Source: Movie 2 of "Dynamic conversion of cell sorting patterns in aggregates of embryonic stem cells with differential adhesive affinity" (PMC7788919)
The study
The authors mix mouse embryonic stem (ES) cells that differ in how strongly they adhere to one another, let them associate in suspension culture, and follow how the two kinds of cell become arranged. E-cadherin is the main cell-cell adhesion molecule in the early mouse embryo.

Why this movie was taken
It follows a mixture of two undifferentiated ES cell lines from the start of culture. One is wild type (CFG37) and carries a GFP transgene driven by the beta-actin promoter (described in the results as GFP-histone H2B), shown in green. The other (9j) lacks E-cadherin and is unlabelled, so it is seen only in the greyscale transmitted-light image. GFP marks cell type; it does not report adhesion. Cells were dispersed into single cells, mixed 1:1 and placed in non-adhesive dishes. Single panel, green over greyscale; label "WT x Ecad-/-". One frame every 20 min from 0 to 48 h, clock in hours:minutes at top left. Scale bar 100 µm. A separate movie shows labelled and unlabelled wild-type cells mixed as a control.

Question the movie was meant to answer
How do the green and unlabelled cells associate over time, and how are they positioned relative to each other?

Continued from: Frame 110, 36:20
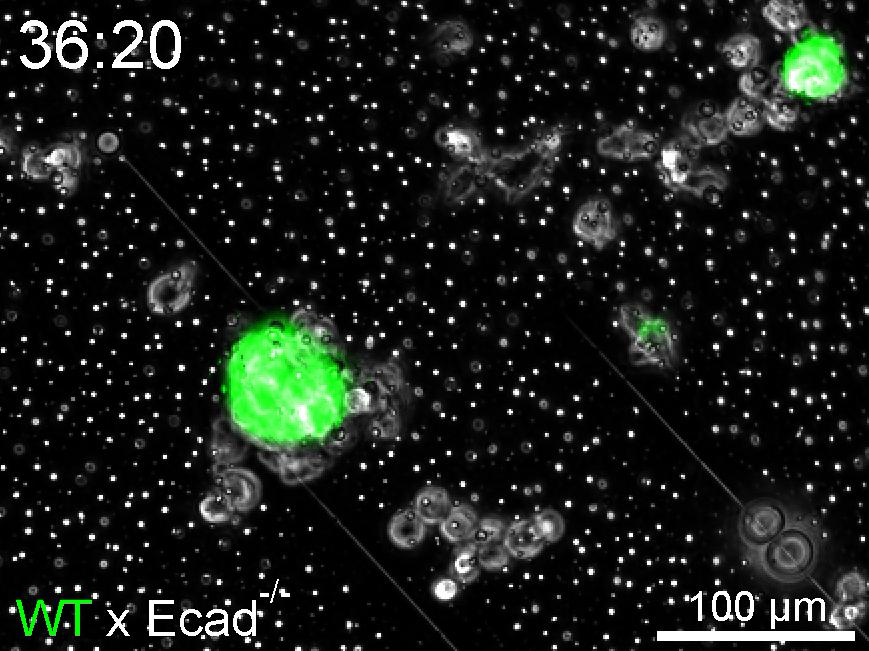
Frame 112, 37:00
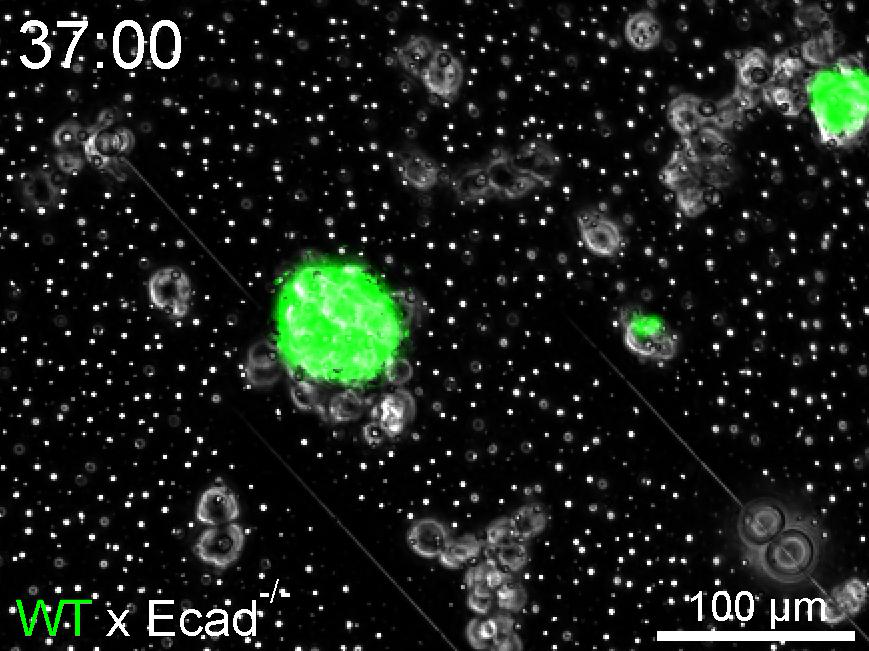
The wild-type cells keep holding together as a single mass, and whether the hollow has closed remains undecided. By 36:40 the mass is angular, with a shallow dip capped by unlabelled cells. By 37:00 it is near-round again at about 65 µm, and that side looks bare. A change this quick suggests turning more than remodelling.

The unlabelled pair that had reached the fringe is free by 36:40 and left behind as the aggregate moves about 40 µm the other way. Its contact was too weak to tow it. Other unlabelled cells do travel along, and now form separate rounded bumps along the trailing side.

The unlabelled chain folds into a branched clump with cell outlines still distinct. In the small weakly labelled group, GFP gathers into a compact cap beside a rounded unlabelled neighbour, possibly one wild-type cell contracting; no division is resolved.

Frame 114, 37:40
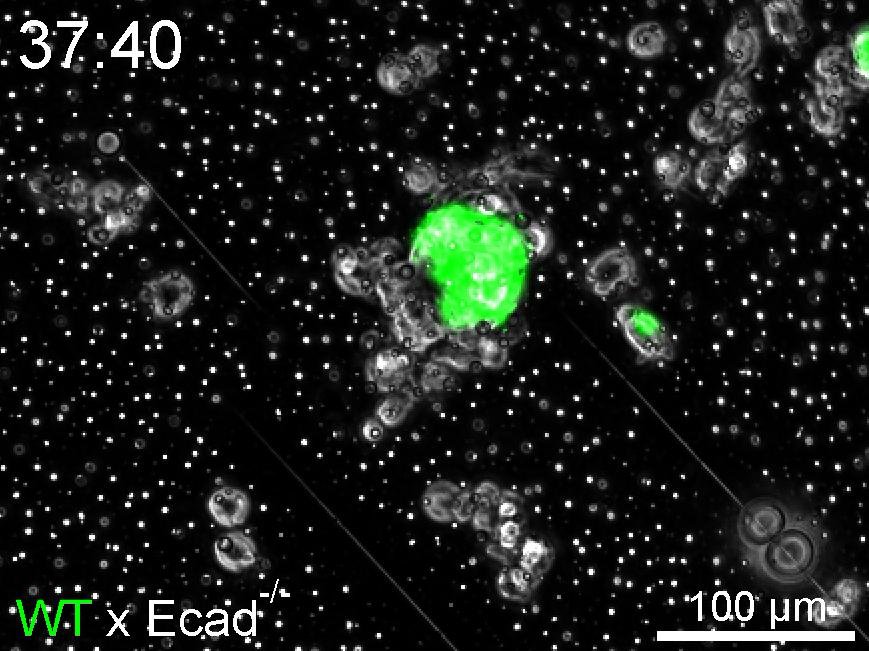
The wild-type mass still has its hollow. By 37:40 a notch reappears on one side, facing a patch of unlabelled cells. The outline was still near-round at 37:20, making turning more likely than a new indentation, so the hollow was probably only out of view from 36:00. Cells lacking E-cadherin in or near the mouth could keep wild-type surfaces apart.

The core moves about 20 µm by 37:20, then about 60 µm in the next 20 minutes without visibly losing GFP-positive cells. Its unlabelled partners spread into a ragged, beaded trail, mostly behind it. Many were probably hidden above or below the core, so its bare sides earlier did not mean few attached cells. The leading side reaches a loose unlabelled chain, though overlap alone does not prove adhesion.

Elsewhere, an unlabelled clump gathers into a rosette by 37:20, then reopens into a chain, showing again that these contacts gather cells without compacting them.

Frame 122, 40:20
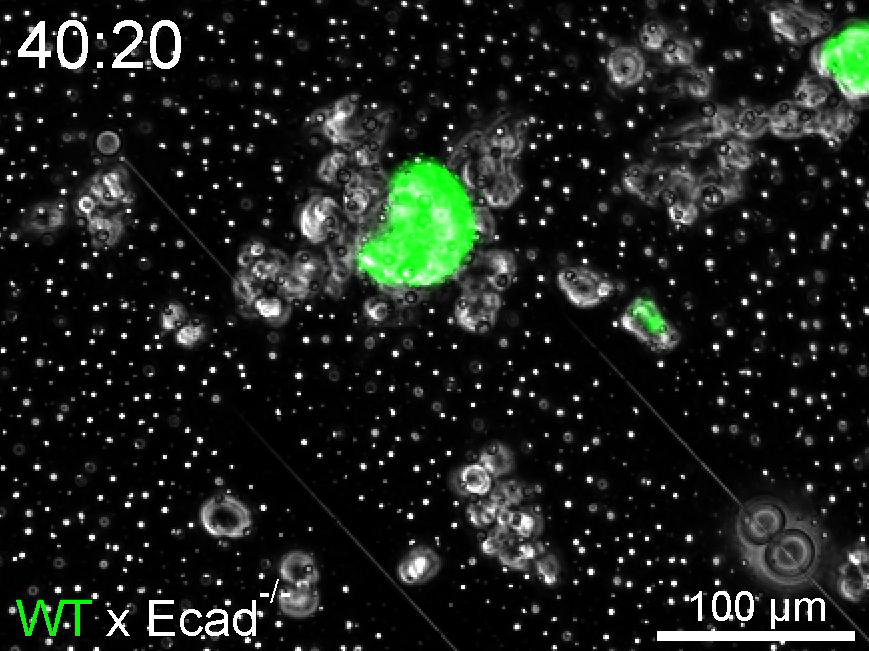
The wild-type mass keeps its hollow, which looks like a lasting shape rather than a passing stage of rounding. Its notch stays open throughout, always facing unlabelled cells, and widens into the smooth concavity of a bean by 40:20. Modest turning could exaggerate the widening, but the persistence suggests the two arms are not zipping together. Unlabelled cells packed against the hollow may hold them apart, though uneven growth could also do so. The mass stays about 61 by 65 µm, so any growth is too small to detect.

The boundary stays sharp, with no visible GFP-positive cells scattering outward. The unlabelled trail becomes loose, knobbly patches on several sides, some separated from the core by gaps: more a porous halo than a cohesive envelope.

A lone unlabelled cell still single at 39:40 rounds up brightly at 40:00 and is two smaller bodies by 40:20, probably by division, so 9j cells apparently proliferate without compacting. In the weakly labelled group, GFP elongates by 40:00, but no division is resolved.

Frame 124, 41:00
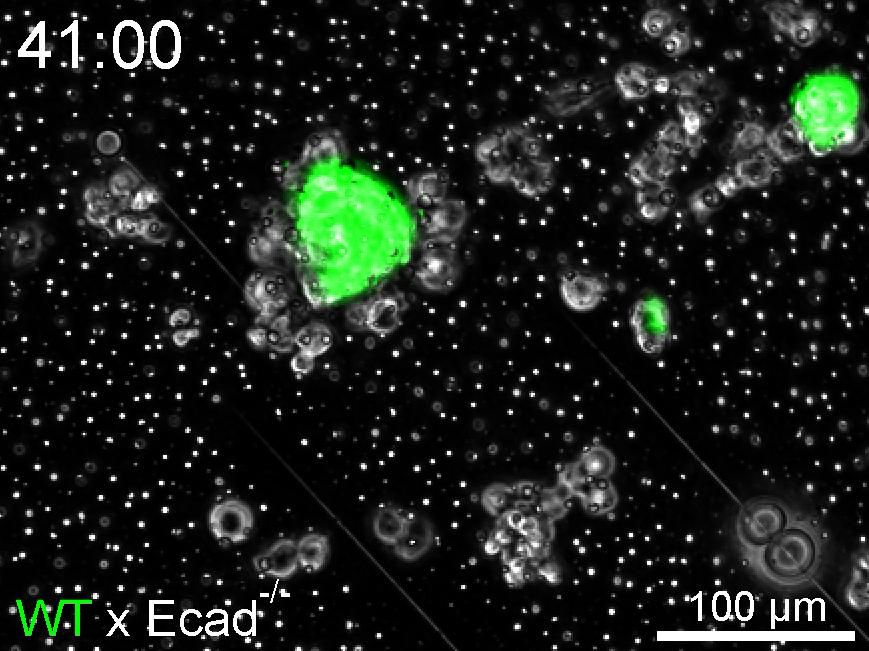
The wild-type mass stays cohesive and moves about 35 µm, while its unlabelled partners show how unevenly they are attached. Several rounded cells keep pace with the core on its trailing side, but a small patch near its upper flank at 40:20 is left behind across a widening gap. That patch was probably only adjacent or very weakly bound, so some of the halo I described was not really attached. Toward the leading side, the core closes in on loose cells, yet they still form separate bumps.

The bean-shaped hollow is clear at 40:40, then gives way to a nearly straight edge by 41:00, with the mass now a rounded triangle about 61 by 75 µm. Arms drawn together by E-cadherin contacts could contribute, but similar notches have reappeared before, so turning is more likely, and the extra length need not mean growth.

Below, the unlabelled clump branches without smoothing. A compact unlabelled body that was round and bright inside at 40:20 is two lobes by 40:40; this rounding just before it splits makes division more likely than a turning pair.

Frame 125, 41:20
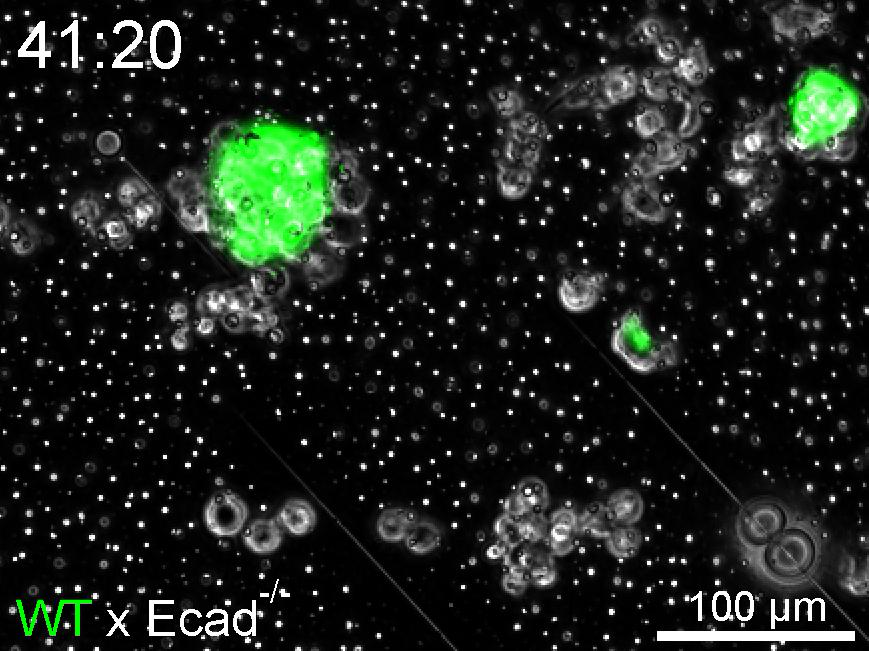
The wild-type mass keeps its E-cadherin-bearing cells together through another move of about 45 µm, while its unlabelled partners follow to different degrees. It stays about 60 by 72 µm but changes from a rounded triangle to a blockier form. No deep notch is visible, but one frame cannot separate closure of the hollow from turning.

Rounded unlabelled cells along the trailing side travel with the core, so their contacts carry load. The patch below moves only about half as far, comes up against a small unlabelled pair, and now seems linked to the core by one or two cells, probably a weak tether. The loose group ahead barely moves, once more arguing against uniform flow.

A single unlabelled cell and a nearby pair line up into a row of three round bodies without flattening, while the branched clump reopens. In the weakly labelled group, unlabelled material now curves around the GFP-positive part, by cell shape change or turning.

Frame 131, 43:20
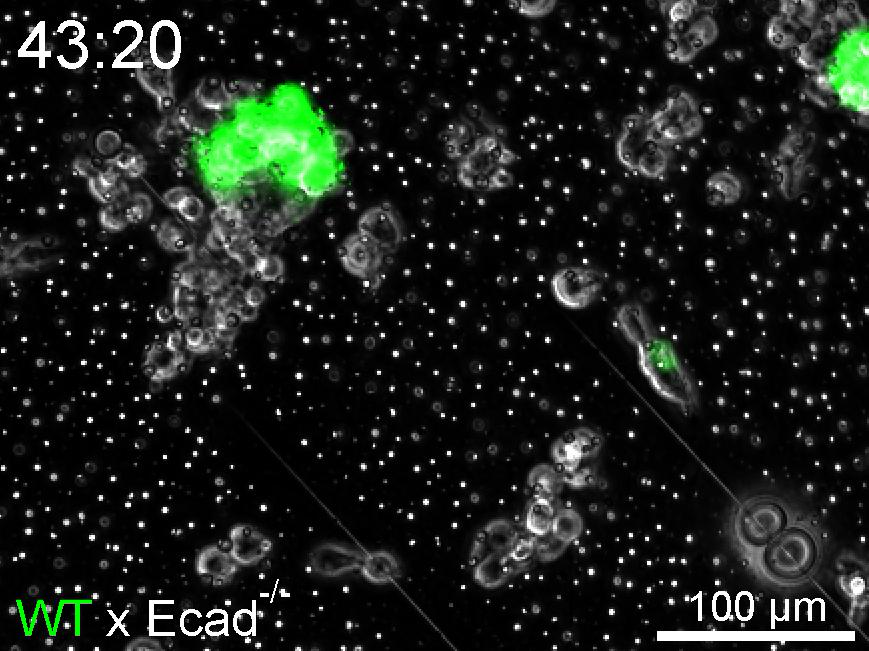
The wild-type mass has kept its hollow: the blocky outline at 41:20 was mostly a turned view, not closure. A notch shows by 42:00, filled with unlabelled cells, and by 42:40 the mass is an arch, its mouth swung round by roughly an eighth of a turn. It stays one cohesive body, now about 74 by 58 µm, so E-cadherin contacts hold the arms without drawing them together, probably because trapped 9j cells keep the facing surfaces apart.

The unlabelled cells spilling from the mouth join the patch below by 42:40, turning the weak tether I described into a continuous, knobbly tail about 95 µm long. Beside it, one unlabelled cell lies clear by 42:20, rounds brightly, and is a two-lobed body by 43:20, possibly after division.

The weakly labelled group stretches into a spindle of nearly 70 µm, and one unlabelled cell of a separate pair also elongates by 43:20, further support for some grip on the dish.

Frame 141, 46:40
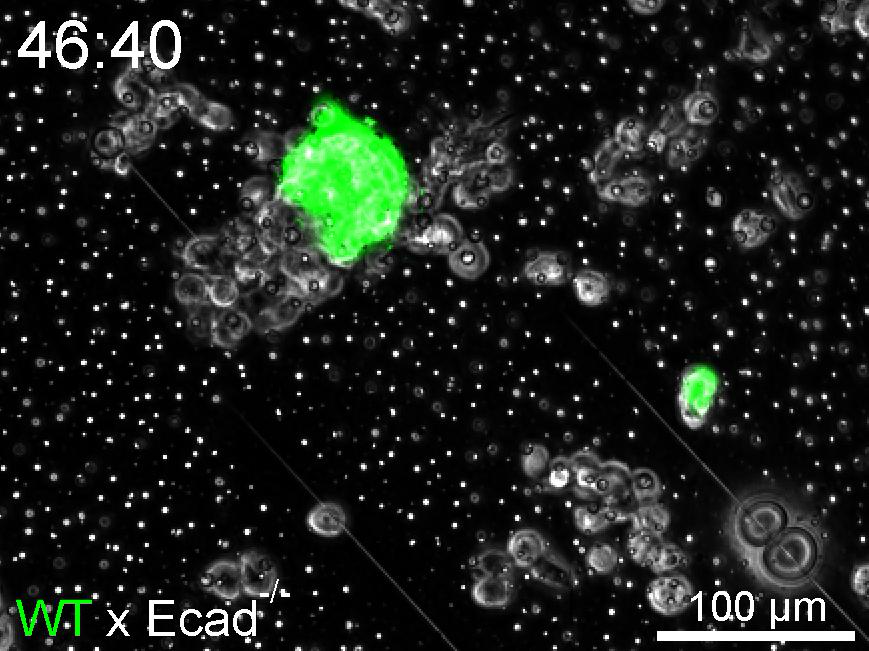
The wild-type cells remain one cohesive body, and the arch I described at 43:20 no longer shows. The mouth is hardly visible by 44:00, returns as a shallow dip filled with unlabelled cells at 44:40–45:00, and from 45:40 to 46:40 is at most a flat or faintly dented flank against the unlabelled patch. E-cadherin contacts may finally be drawing the arms together, but after several false closures, turning remains as likely. The mass is now about 67 by 85 µm including its protruding bumps, yet its projected area is no larger than at 44:00, so growth within this interval cannot be separated from changes of view.

The unlabelled tail was not a stable structure: it thins into a bent chain by 44:00, forks by 45:00, then regathers into a broad, knobbly patch on one flank. When the core shifts about 50 µm after 46:20, much of this patch stays with it, while an outlying group is left behind, again showing uneven attachment.

The weakly labelled group contracts from a spindle into a compact, brighter body by 45:00. Rounding probably concentrates its GFP; mitosis or death is possible, but no division is resolved. The tip of an unlabelled chain touches it at 45:20, but the chain has withdrawn by 46:00.

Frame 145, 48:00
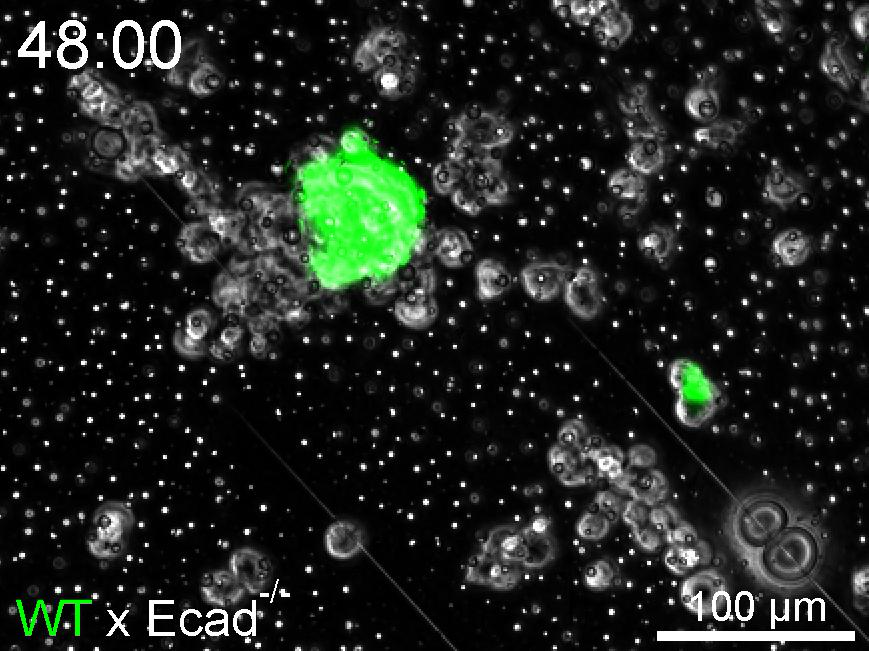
By the end of the culture, the wild-type cells form one compact body with the E-cadherin-null cells loosely attached outside it: sorting is clear, but stable envelopment is not. The mouth I thought might have closed at 46:40 reopens as a notch by 47:00, shallows, and is a nearly straight, slightly indented edge at 48:00, still against unlabelled cells. Turning probably explains much of this cycling. The mass stays about 66 by 83 µm including its bump, so no growth is detectable over this interval.

The unlabelled patch loosens into separate round cells by 47:20, regathers, and by 48:00 reaches a neighbouring unlabelled chain. Another chain extends toward the small GFP-positive group, then retracts without joining. Weak adhesion thus allows capture, but not durable compaction. That small group ends with GFP between two unlabelled lobes, so local geometry still varies. Attributing the sorting to E-cadherin also depends on the separate wild-type control.

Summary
Wild-type ES cells can join through E-cadherin, which binds E-cadherin on a neighbour and couples to cortical actin; 9j cells must rely on weaker adhesion. At 00:00 both types were mostly rounded cells mixed in a loose chain. Cells first gathered indiscriminately, folding into a loose clump by 00:20, with GFP-positive cells still scattered at 03:00. Between 05:00 and 05:40 the wild-type cells in the largest aggregate consolidated into one compact mass, leaving unlabelled cells outside. The core then stayed cohesive while unlabelled cells detached, returned and shifted around it. Its projected area roughly doubled by 24:40 without a visible arrival of GFP-positive cells, so probably through division. A second wild-type group, held from 24:20 mostly through unlabelled cells, joined the core by about 28:00. A hollow containing unlabelled cells showed in the core repeatedly from about 19:20, well before that capture, and was clearest at 20:20, 34:20, 40:20 and 42:40. The core widened from about 40 by 25 µm at 06:00 to 66 by 83 µm at 48:00. Unlabelled cells became more numerous, through arrival and probably division, but stayed in knobbly, reversible chains and patches. Turning confounded many apparent shape changes.

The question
The two types associate at first, then segregate: wild-type cells form a compact core, and unlabelled cells attach loosely outside it. The frames at 00:00, 03:00 and 06:00 show sorting; 23:00, 36:00, 40:20 and 48:00 show that it lasts. Unlabelled cells usually sit as one-sided lobes or patches, partly within the core's hollow, rather than as a complete shell, and many remain separate. In earlier work with the same two lines, 9j cells enveloped a wild-type core after two days in suspension (PMC3925315); this movie reproduces the sorting but not a full envelope. The movie answers the positioning question clearly for the main aggregate, with support from a second one, but only partly in general: there are few aggregates, small groups vary, and projection hides depth. It does not by itself show that E-cadherin loss causes the sorting. In the separate wild-type control, labelled cells also form sizeable patches, often with unlabelled cells outside, but there the unlabelled cells largely compact into the same body. A joined GFP-positive patch alone is therefore weak evidence; the unlabelled cells' failure to compact is the stronger contrast. Quantifying mixing against that control and restoring E-cadherin in 9j cells would test the cause.

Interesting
1. The wild-type mass kept a hollow facing unlabelled cells (19:20–20:40, 23:40, 27:40–28:20, 30:40–35:00, 37:40–40:40, 42:00–43:20). It is not a leftover fusion seam, because it preceded the capture and lay opposite the joining group at 27:40. Trapped 9j cells may block closure, or wild-type cells may be starting to wrap around them. The second idea gains some support from other aggregates of this study, filmed from 24 h or sectioned at 48 h, in which GFP-positive cells form a curved band or outer layer around unlabelled cells; this movie does not reach that arrangement. The recurrence is convincing; the cause is uncertain. Three-dimensional imaging with labelled 9j cells, or removing them, would test this.

2. Unlabelled cells gathered, travelled with the core and bridged two wild-type groups (24:20–27:20), yet did not compact. Residual adhesion could provide capture without strong cohesion. N-cadherin is a good candidate: 9j cells were found to carry about six times the wild-type level (PMC3925315). I am fairly sure of the behaviour, but not that N-cadherin causes it here. Calcium removal, blocking N-cadherin and measuring separation force would help.

3. The aggregate moved up to about 60 µm in 20 minutes while nearby cells barely moved (36:20, 37:40), and some isolated cells became spindles (15:20, 43:20). Cells may grip the dish and move actively, although currents could push the taller aggregate more. My confidence is low. Inhibiting actomyosin, tracking beads and comparing dish coatings would separate these.

